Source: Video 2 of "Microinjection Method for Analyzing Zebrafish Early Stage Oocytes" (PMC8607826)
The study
The authors describe a protocol for dissecting zebrafish ovaries, embedding small clumps of early-stage oocytes in agarose, and injecting them with mRNA for live imaging.

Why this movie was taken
It demonstrates a hand-dissection step before embedding. A piece of adult ovary lies in L-15 medium in a glass petri dish under a microscope. The text cites the movie for sorting oocytes by stage. It describes stage III oocytes as opaque, early stage III as grainy, and stage I as small (40–100 µm); healthy ones are clear and round. Connective tissue surrounds the oocytes. The dark tapered tools are probably forceps. Single colour view, no fluorescent marker; genotype not stated. A mouse cursor may appear. No scale bar, clock or frame interval is given, and many frames are duplicates.

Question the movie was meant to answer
How is the ovary tissue handled at this step, and how do the clump and its oocytes change?

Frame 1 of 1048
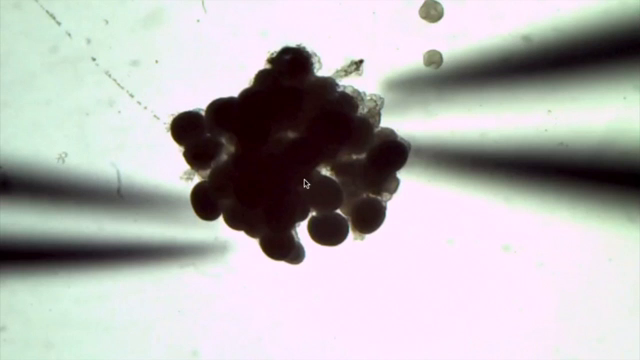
This piece of adult zebrafish ovary holds oocytes of different ages side by side, because the fish ovary keeps recruiting young oocytes while older ones fill with yolk. Each growing oocyte normally sits in a follicle, wrapped by an envelope, granulosa cells and thin theca, and collagen-producing stroma between them plays a structural role (PMC9191896). Oocytes darken in transmitted light as they grow, first with cortical alveoli and then with yolk made from liver-derived vitellogenin, so opacity gives a rough stage without any label.

Most of the visible mass is large, round, opaque follicles, probably stage III, overlapping so densely that the core passes almost no light. Between them and along the edge nearest the right-hand tools, clear small-celled tissue protrudes, probably stage I oocytes with stroma. Two pale spheres lie free of the clump. They measure roughly half to two-thirds of an opaque follicle's diameter, so they are probably growing follicles that have little or no yolk rather than stage I oocytes. A pale notch in the smaller one may mean it is dented or partly collapsed.

The dissection will test how firmly this tissue holds together, and whether the fragile young oocytes can be freed from their yolky neighbours intact. For now the clump is cohesive and its follicles rounded, with the probable forceps flanking it and no clear deformation from pulling.

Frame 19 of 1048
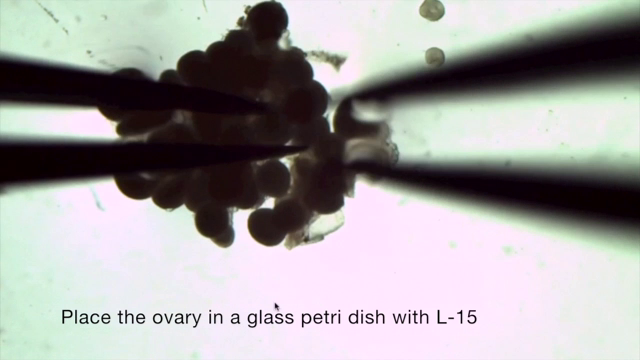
The ovary yields between its follicles rather than through them, which suggests that the stroma joining them is weaker than each follicle's own wall. The forceps first close in from both sides with little deformation. The clump then shifts and spreads from one image to the next, opening a cleft on the side toward the right-hand pair, where one opaque follicle and some clear tissue are drawn away from the main mass. The picture renews only about every three to four frames, so this suddenness doesn't measure how fast the tissue gave way. The tissue still seems bridged lower down, so the separation looks partial.

The opaque oocytes mostly keep their round outlines, and no obvious yolk cloud appears. The envelope and follicle cells probably help them resist the pull, while the softer matrix between them stretches or tears. Individual follicles are now easier to tell apart because they overlap less, not because the oocytes have cleared. A pale, folded sheet exposed at the lower edge is probably stroma or ovarian lining, though an emptied follicle is possible.

The L-15 named in the caption supplies salts and nutrients and holds pH in room air during handling.

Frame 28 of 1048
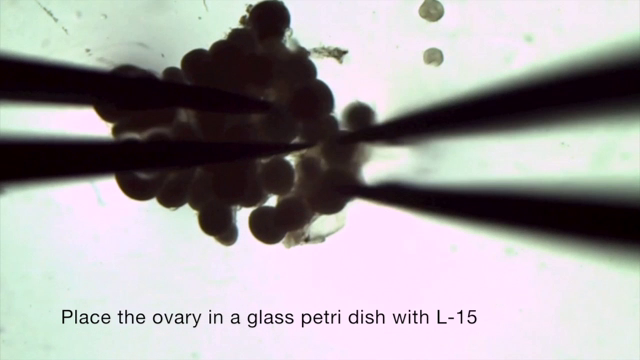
The stroma is behaving like a flexible hinge: the follicles at the right-hand edge are pushed around, yet they stay beside the main mass and none floats free. The tissue there changes little at first as the right-hand tips close in, then rearranges abruptly. A rounded, opaque follicle now sits blurred on the far side of the upper tip. It is probably the one that lay between the tips before, rolled or lifted out of the focal plane. The clear tissue next to it is no longer resolved, and loss of focus could explain this as well as tearing.

The cleft I described earlier has narrowed, so it was at least partly tissue flexing open rather than a lasting tear. The rest of the clump hardly shifts, probably because the left-hand forceps anchor it. Its opaque follicles remain round with no visible yolk leak, so their walls still appear to be holding.

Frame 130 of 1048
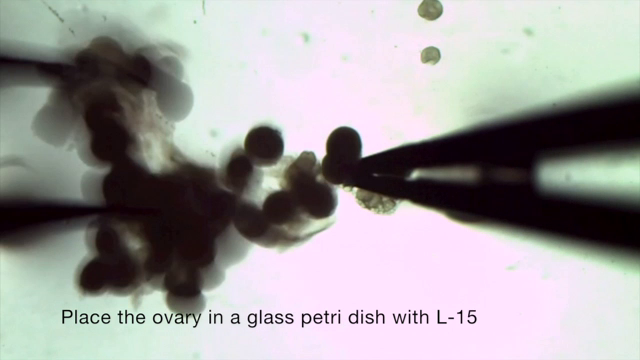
The stroma now takes the load and unfolds, turning the compact clump into a lobed, stretched chain of follicles. The right-hand tips first draw back, showing an intact opaque follicle with a lobed cluster of clear, rounded units beside it. When they return, an opaque follicle comes to lie between them, and they close over it, leaving only the clear cluster protruding. Then the main mass is drawn away, and a loose group of opaque follicles opens out between it and the gripped edge. A pale fibrous strip also appears within the main mass, probably stroma or ovarian lining that had been hidden among overlapping follicles.

The opaque follicles in focus remain round with no evident yolk spill, which supports the idea that their walls outlast the matrix joining them. The folded sheet now curves around its neighbouring follicles, making a connective layer likelier than an emptied follicle. The protruding clear tissue had the same rounded, lobed texture before the tips closed, so it is probably a cluster of small young oocytes rather than follicle crushed by the grip. Continuity to the gripped follicles is uncertain. The translucent follicles around the main mass are probably frame-blending ghosts, not oocytes clearing.

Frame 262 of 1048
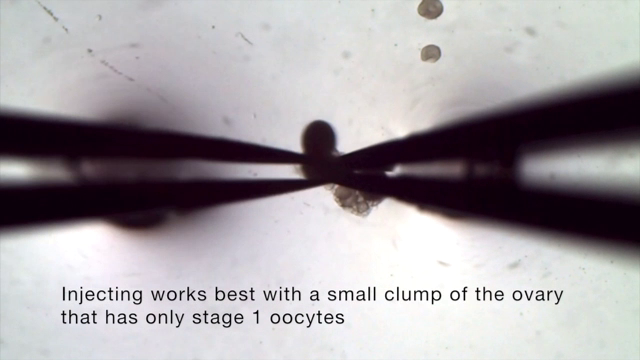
The stroma has now failed completely between the bulk of the ovary and the gripped fragment. It first acts as an elastic tether: as the left-hand tips let go, the nearest opaque follicles jump back toward the fragment by about half a follicle's width, although drag from the leaving tips may contribute. The left-hand forceps then close near the junction, and the mass comes away, leaving a clear gap bordered by frayed strands, probably torn matrix, with a small wisp on the fragment's side. The opaque follicles still look round and shed no obvious yolk, so the break again ran between follicles.

The fragment shows two opaque follicles as a figure-of-eight outline, and the one that came to lie between the right-hand tips is probably still enclosed there. The grainy tissue keeps its rounded, translucent units throughout, as expected of packed stage I oocytes. Lacking yolk, such oocytes pass light, which suits imaging and fits the caption's advice to use stage I clumps.

The left-hand forceps return and close on the base of the opaque follicle, probably to remove it next. Follicle and clear clump shift together, so they are still joined or held together by the tips.

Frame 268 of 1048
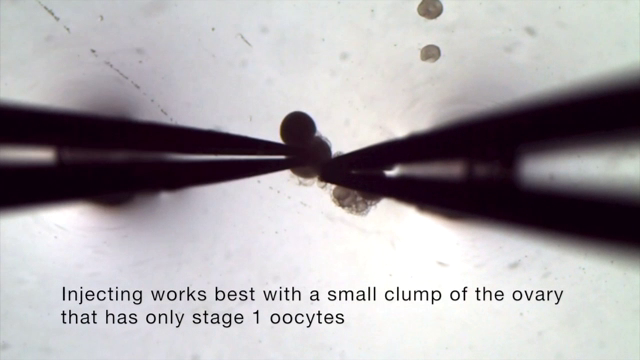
The tissue joining the yolky follicles to the young-oocyte clump is now giving way or stretching. In one step, the left-hand forceps draw the opaque follicle away while the grainy clump stays almost still against the right-hand tips. Earlier the two shifted together, so the link between them has become slack or partly torn. Small translucent pieces remain near the junction, so I can't say they are fully separated.

The move brings the second dark follicle clear of the right-hand tips. Clear, rounded bits cling to its edge, probably small oocytes or stroma, which suggests that young oocytes are lodged right against the growing follicles and some may leave with them. The first follicle looked oval before and is now sharply round, through elastic recovery or simply better focus and a new tilt. No yolk leak is evident. Afterwards the tissue barely changes as the left-hand tips narrow slightly.

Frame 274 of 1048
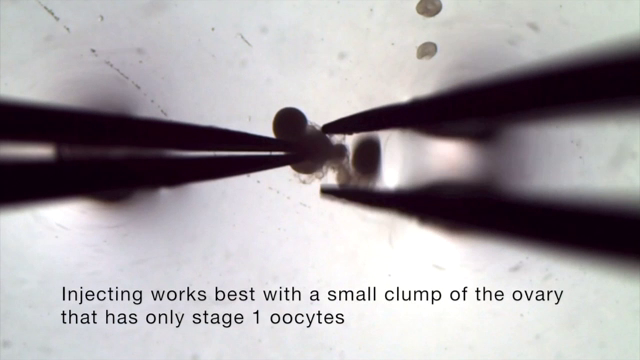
The tissue still bridges the yolky follicles and the young oocytes, so the link I thought might be torn was probably only slack. Nothing shifts at first. Then the right-hand tips open, and the uncovered tissue stays gathered beside the left-hand grip as small, translucent, rounded bits in a frayed cluster, with nothing seen drifting away. The grainy clump no longer protrudes below the right-hand tips; it has probably swung up into this cluster as the pinch was released, since stroma recoils and pivots when unloaded.

A blurred, opaque body now sits between the open tips, about the size of the round follicle. It is probably the third yolky follicle, which lay between these tips before they closed; stacked tissue could look as dark. The held follicle stays round without visible yolk leak.

The smaller free body looks oval for the moment, but the outline changes as the opening forceps arm nears it in the medium, so it is probably image distortion at the liquid surface and says nothing about the body's own shape.

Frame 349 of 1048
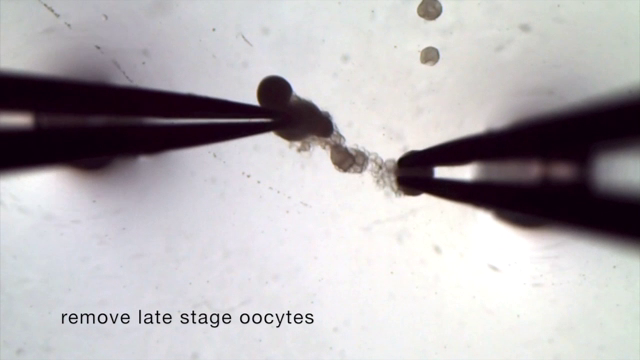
The stroma is being drawn out into a thin chain as the yolky follicle at its end is pulled away, yet it still links oocytes of several stages. When the right-hand tips withdraw, the dark body between them stays attached to the clump as a discrete opaque follicle, which supports my count of three. The tips then close around it with little effect on the tissue. Only once they pull does the bridge lengthen, fairly steadily, while the left-hand grip anchors the other end.

The stretch spreads out tissue that had been stacked: small, clear, rounded units, probably stage I oocytes, line the strand beside a larger, grainy body of intermediate opacity. That body is plausibly a stage II or early stage III follicle, its cortical alveoli or first yolk scattering some light. A somewhat paler neighbour is pressed flat against it and may be a second growing oocyte. The units keep rounded outlines, so the matrix between them probably takes most of the strain. No yolk cloud appears, though the tips hide much of the gripped follicle.

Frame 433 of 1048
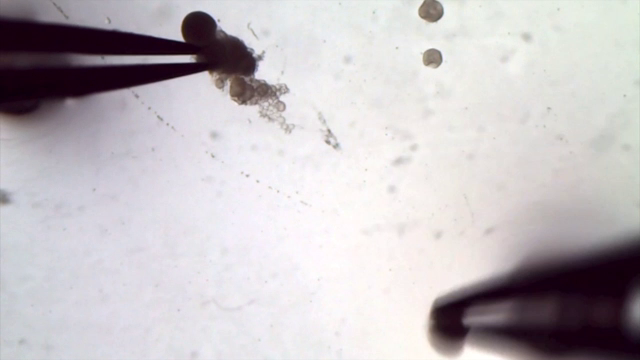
The stroma linking the gripped yolky follicle to the young oocytes has now failed, freeing one late-stage follicle, as the on-screen label describes. The bridge thins to a faint strand carrying a few tiny rounded units, and holds while the left-hand tips briefly open and regrip. It then parts near the follicle, leaving most of the torn tissue with the clump. Failure where few or no oocytes lie fits matrix fibres carrying the load.

The follicle bulges smoothly from the tips as it is carried off, with no visible yolk cloud, so its wall probably stayed intact. That settles the dark body as a discrete yolky follicle.

Once unloaded, the remaining chain shortens and bunches against the intermediate-opacity follicle, probably through elastic recoil of the stroma, though fluid drag may help. Its small, clear units, probably stage I oocytes, still look rounded. A ragged wisp came to light beneath the chain before the break and stays put while the clump moves, so it is probably stroma, perhaps with a few tiny oocytes or cell remnants, already shed onto the dish. At least two opaque bodies remain at the left-hand tips.

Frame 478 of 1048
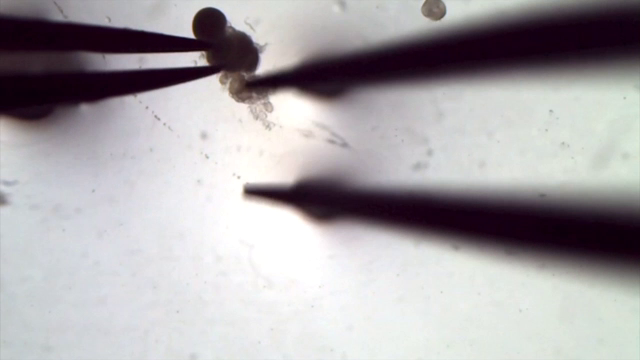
The stroma's recoil has slowed but not quite stopped. After the yolky follicle is carried off, the young-oocyte tail creeps closer to the intermediate-opacity follicle, shortening by roughly another tenth, as a viscoelastic matrix would. A tiny forked bit beside the shed wisp creeps toward the tail's end, perhaps on a thread too fine to resolve. The wisp itself keeps its place, as if stuck to the dish. No small oocytes are seen dispersing, so residual matrix probably still ties them to the intermediate follicle.

The right-hand tips then return open and apparently empty, and the upper one descends onto the clear-celled tail. The visible units stay rounded and attached, although the tip hides part of the tail. The wisp's outline smears as the tips enter the liquid, probably distortion at its surface rather than movement of the tissue.

The second opaque body at the left-hand grip now shows a smoother, rounder outline, probably because the clump has tilted. That favours a second intact yolky follicle rather than stacked tissue. No yolk cloud appears, and nothing has yet been pulled free.

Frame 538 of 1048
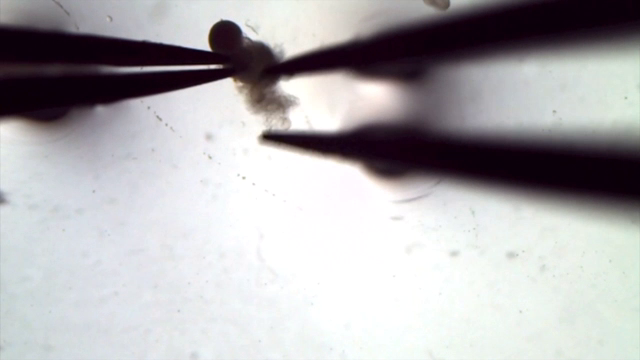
The stroma still ties the young oocytes to the yolky follicles and bends without visibly failing. The upper right-hand tip goes back and forth several times between the tail and the side of the second opaque body, as if teasing the tissue apart, while the lower tip closes in. The tail stays attached throughout and, whenever it is uncovered and in focus, shows a cluster of small, clear, rounded units, probably stage I oocytes. Its fuller look was probably tissue hidden by the tip rather than newly unfolded.

The cluster blurs more than once as the tips shift and each time sharpens again with its round outlines intact, so the blur at the end is probably motion or distortion at the liquid surface rather than crushing.

The round opaque follicle keeps its smooth outline with no yolk cloud, and the whole clump moves with the left-hand grip, so that anchor still holds. The shed wisp seems to bend and straighten as the tips enter and leave, but it stays near its old place, so it has probably not been carried off.

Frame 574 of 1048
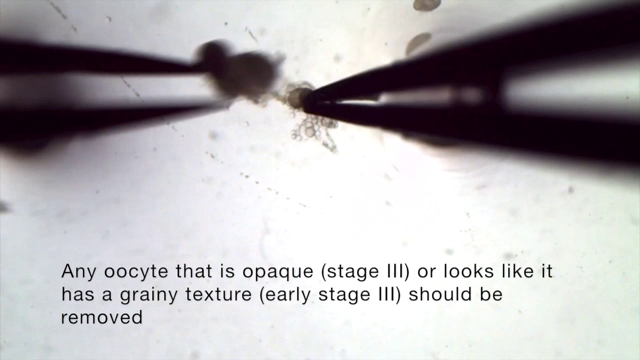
The stroma is sliding open between the two larger follicles and the young oocytes, leaving only a thin bridge of translucent tissue. Little changes while the upper right-hand tip moves back down to the tail, whose round units come back into focus. The right-hand tips then close on the tail, and the clump stretches into two groups. The bridge lengthens slightly more as the left-hand tips open. The dark follicles shift with the upper left-hand tip, so they are probably still stuck to it.

The spread tail resolves into a grape-like cluster of clear, round units, almost certainly stage I oocytes, which supports the view that the tips have not crushed them. Beside the grip sits a smaller round body of intermediate opacity, plausibly a stage II or early stage III follicle; growing oocytes probably share stroma with the youngest ones. The caption calls for removing opaque and grainy oocytes, whose cortical alveoli and yolk scatter light. The two larger follicles have blurred, probably by motion or by lifting out of focus, and no yolk cloud appears.

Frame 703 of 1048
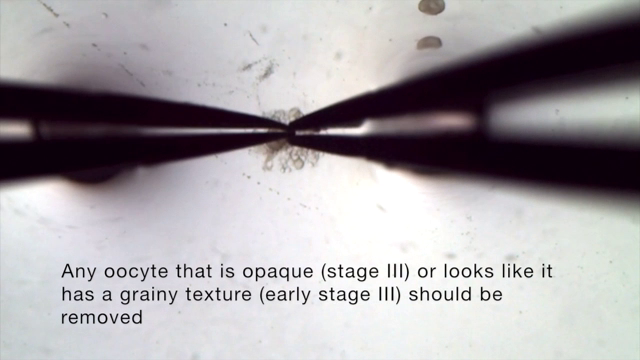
The stroma bridge has now parted, separating the two late-stage follicles from the young oocytes. The left-hand tips reopen, close on the bridge itself and draw it into a thin, taut strand. As both opaque follicles are carried off, the strand gives way and its end lags behind as a streaming, ragged stub that shortens, probably by recoil. Gripping the matrix directly probably spares the oocyte walls: both dark follicles still looked rounded just before they left, with no yolk cloud.

Separation isn't perfectly clean. Small, rounded units cling beneath the second follicle, so a few young oocytes may have left with it. Stippled streaks and a line of tiny particles also appear along the follicles' path, probably stroma or cell fragments rubbed off on the dish; spilled follicle contents can't be excluded.

What remains is mostly clear, rounded units, probably stage I oocytes, around the intermediate-opacity follicle, which the right-hand tips release and regrip. The left-hand forceps then return, and both pairs meet within the clump. Clear oocytes still look rounded on either side, but the tips hide the intermediate follicle, so I can't tell whether it is intact or being torn free.

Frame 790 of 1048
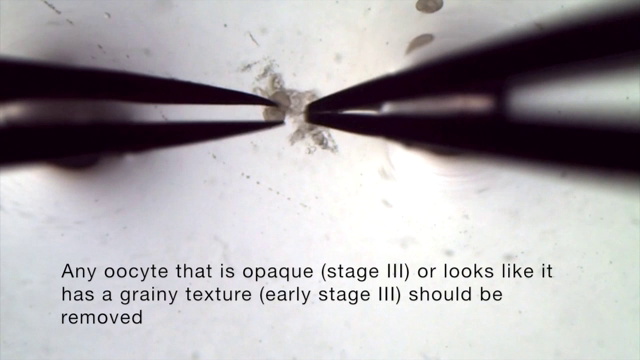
The stroma still holds the growing follicles to the young oocytes, but the clump is being turned and opened so that they lie at an accessible edge. The left-hand forceps drop to the lower side and release, and the tissue stays gathered on the right-hand tips, tilted rather than torn apart. The intermediate follicle reappears with a rounded outline, so the tearing I couldn't exclude earlier probably didn't happen.

It isn't alone. As the left-hand tips open and reposition, two rounded, grainy bodies of similar size overlap and then lie end to end. Their overlap looks darker than either alone, so both still pass light and neither is packed with yolk. Each is only about half an opaque follicle's diameter. Both are plausible stage II or early stage III targets for removal, and the tips end up straddling them.

At the end the clump spreads between the two grips, and the young tissue looks thinner and more ragged, especially at its lower end, where round outlines are harder to make out. Stretching, defocus or damage to some stage I oocytes could each explain this, and the shed wisp on the dish adds to the raggedness there. Nothing has visibly separated yet.

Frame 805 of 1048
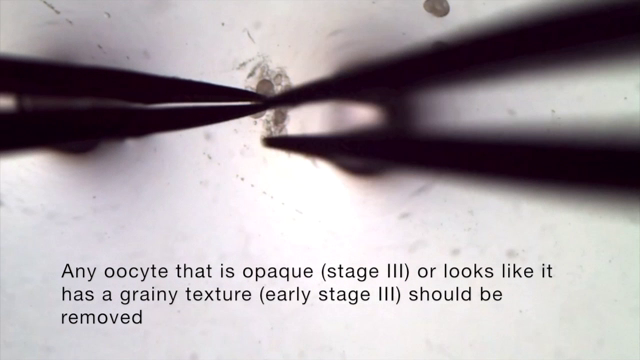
The stroma gathers the clump back together once it is no longer held at both ends, so the stretch in the young tissue was largely reversible. The left-hand tips close while the right-hand tips open and back away. The clump, first blurred, then settles into a compact group on the left-hand grip, through elastic recoil, a focus change or both. Clear, rounded units reappear like grapes at its lower end, so the raggedness I noted there was probably mostly stretch and defocus, though damage to a few stage I oocytes can't be excluded.

One grainy follicle stays round above the closed tips and part of the other shows below them, with no visible cloud of contents. A third dark body now stands out among the clear units. It absorbs nearly as much light as the grainy follicle above the tips, so it may be another growing oocyte, although several clear cells stacked together could look as dark.

The right-hand tips finally return and straddle the clump, probably to regrip it; nothing has separated.

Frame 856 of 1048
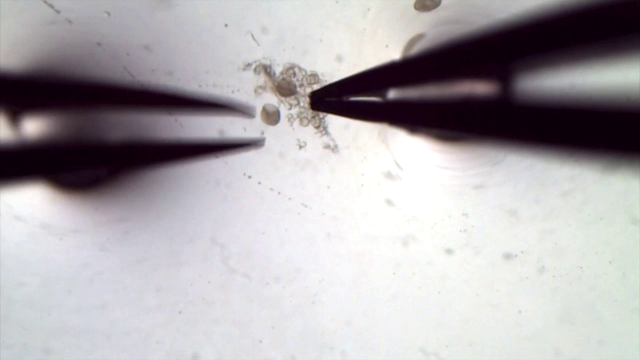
The stroma has opened around one of the two grainy follicles, which now lies beside the clump with no connection I can resolve. The right-hand tips close on the young tissue and draw it away a short distance. The left-hand tips then open, exposing the follicle between them. It doesn't follow the tips as they back off but shifts slightly toward the clump, through fluid motion or a fine strand of matrix, so full detachment is only probable. It is about half the diameter of the opaque follicles and clearly translucent, which fits a stage II or early stage III oocyte. It shows no visible cloud of contents, but one side looks flattened and paler, perhaps from the forceps' squeeze or from its tilt.

The other grainy follicle remains embedded among young oocytes. Spread out and in focus, most of these are clear, round, grape-like units, which weakens my concern about widespread stage I damage. The small, irregular bits at the lower fringe lie where the wisp and forked bit were shed onto the dish earlier, so they are probably not fresh damage.

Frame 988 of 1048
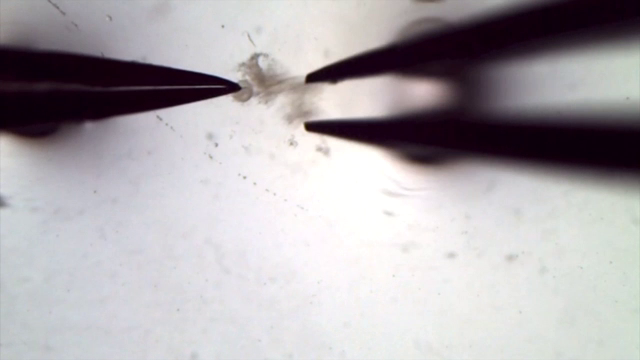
The matrix around the freed grainy follicle has fully let go: the left-hand tips close on it and carry it out of view, while the clump barely moves. Any link to the young oocytes was therefore gone or negligible, and the detachment I called probable is confirmed. No cloud of contents is left behind.

The left-hand tips return, probe the ragged strip beside the remaining embedded follicle, then straddle the follicle and close on it. As they pull, the follicle moves away with the ragged strip, and the tissue is drawn out while the right-hand tips still hold the clump. Those tips then open, and the clump smears between the two grips. The rounded body at the left-hand tips is probably the same follicle, since it stays there throughout the pull. It becomes steadily paler until it is about as translucent as the freed one, so its earlier darkness was probably partly overlying tissue; partial emptying by the squeeze can't be excluded. Separation isn't established.

Individual stage I outlines are lost in this blur, so their health can't be judged. The small bits at the lower fringe stay near their old position, as expected of material already shed on the dish.

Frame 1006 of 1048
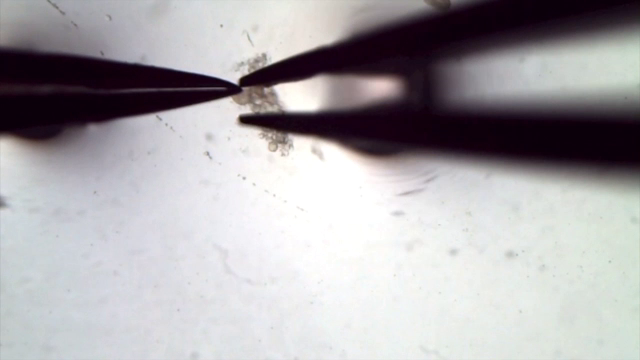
The stroma has sprung the clump back into a compact chain and still holds it to the left-hand grip, so the smear between the two grips was mostly reversible stretch and motion blur rather than shredding. As the right-hand tips lift away, small, clear, rounded units reappear along the chain, including a distinctly round one at its lower end. Many stage I oocytes have therefore probably kept their shape, although the ragged upper end could be torn stroma or a few damaged cells. A darker body also shows in the lower chain, either overlapping cells or another growing oocyte.

The rounded grainy body remains at the left-hand tips, against the clump, partly covered by them. Its outline is intact and its darkness is close to that of the grainy follicle freed earlier, which favours the last obvious growing follicle over an emptied one or a clear neighbour.

After a brief pause, the right-hand tips return and narrow around the young tissue, probably to brace it while the follicle is pulled off. Nothing has visibly separated yet, so the matrix at that junction is probably still intact.

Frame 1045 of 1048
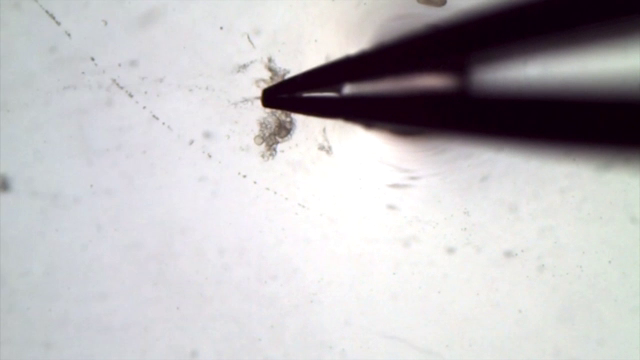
The stroma holding the last obvious growing follicle has now failed, leaving a clump made mostly of young oocytes. The right-hand tips close across the clump and brace it, and the follicle then appears as a discrete, round body on the left-hand tips. A fine strand still spans the gap, which widens slowly before the follicle is carried off quickly and out of view. The follicle stays round with no visible cloud of contents and is about as large and as dark as the grainy one freed before it, so emptying looks unlikely. Frayed strands point from the clump toward its former position, probably torn matrix, which again suggests that the break ran outside the oocyte.

Below the tips, clear, rounded units remain packed like grapes, almost certainly stage I oocytes still tied together by residual stroma. One body among them absorbs roughly three times as much light as a single clear oocyte, more than either freed grainy follicle did alone. It could be a third growing oocyte with tissue over it or a stack of cells, so the sorting may not be perfect. The ragged tissue above the tips may be torn stroma or damaged oocytes, together with streaks shed on the dish earlier, and the tips hide the middle. Rounded outlines suggest that many young oocytes survived mechanically, but they don't prove viability.

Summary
The fish ovary keeps oocytes of many ages together: growing follicles, darkened by yolk and cortical alveoli, share stroma with small, clear young oocytes. No clock is shown and the picture renews only every three to four frames, so times are frame numbers and speeds can't be read. At frame 1 the clump is mostly opaque follicles, probably stage III. Under pulling, the stroma opened and unfolded (19–130), then tore, freeing a small fragment with three opaque follicles and young tissue (by 209). A bridge thinned and parted, releasing one yolky follicle (349–433), and the other two left with the left-hand forceps at about 635. Two smaller grainy follicles, about half as wide and plausibly stage II or early stage III, were then removed, one by 885 and another at about 1027–1035. Between pulls the stroma often sprang the clump back together (133, 433, 805, 1006). Most followed follicles stayed round without a visible yolk cloud, probably because their walls outlast the matrix, although small pieces were shed on the dish (from 371, and at 613–657). The final clump is mainly clear, rounded units, almost certainly stage I oocytes, with one darker body and ragged tissue.

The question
The movie answers this partly. Handling is clear: one pair of forceps anchors tissue while the other pulls, first isolating a fragment (130–262), then removing opaque follicles (349–433, 574–637) and grainy ones (827–885, 955–1035). On-screen text asks for a small, stage I-only clump (268) and for removal of opaque or grainy oocytes (805). The clump shrinks from a dense, opaque mass to a mostly translucent cluster (compare 1 and 1045), and many young oocytes keep rounded outlines. Purity isn't certain: a body as dark as the embedded grainy follicle is visible at 803, and a similarly dark one remains at the end. Stages are inferred from opacity and relative size without a scale bar, tips hide several breaks, and the outlines of tissue near immersed forceps are optically distorted. Round outlines don't show viability or later success with injection.

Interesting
1. Tissue parted between follicles, not through them (19, 209, 433, 635, 1033). Stroma may be the mechanical weak layer, protecting oocytes. Confidence is fairly high for the pattern, lower for the cause. Test by measuring pulling force and follicle rupture with and without mild collagenase.

2. Stretched tissue bunched up once unloaded (133, 433, 805, 1006), and after 433 the young tail kept creeping shorter by about a tenth by 469. Viscoelastic matrix could help the ovary accommodate growing or ovulating follicles; contractile cells could contribute. Confidence is moderate, since fluid drag and focus changes also matter. Test with controlled stretch and release, collagen or elastin staining, and a myosin inhibitor such as blebbistatin.

3. Young oocytes formed grape-like groups against larger follicles (268, 574, 856, 1045). In zebrafish the earliest germ cells lie in a germinal zone at the ovary surface, and one stromal marker is enriched between early but not late follicles (PMC9191896), so these groups might reflect local recruitment or a distinct stroma. They may also simply fill gaps between large follicles. Clustering is fairly certain; its meaning is a guess. Test by mapping oocyte stages in intact, cleared ovaries, with Ziwi or Vasa and somatic-cell markers, and comparing the spacing with a random-packing model.

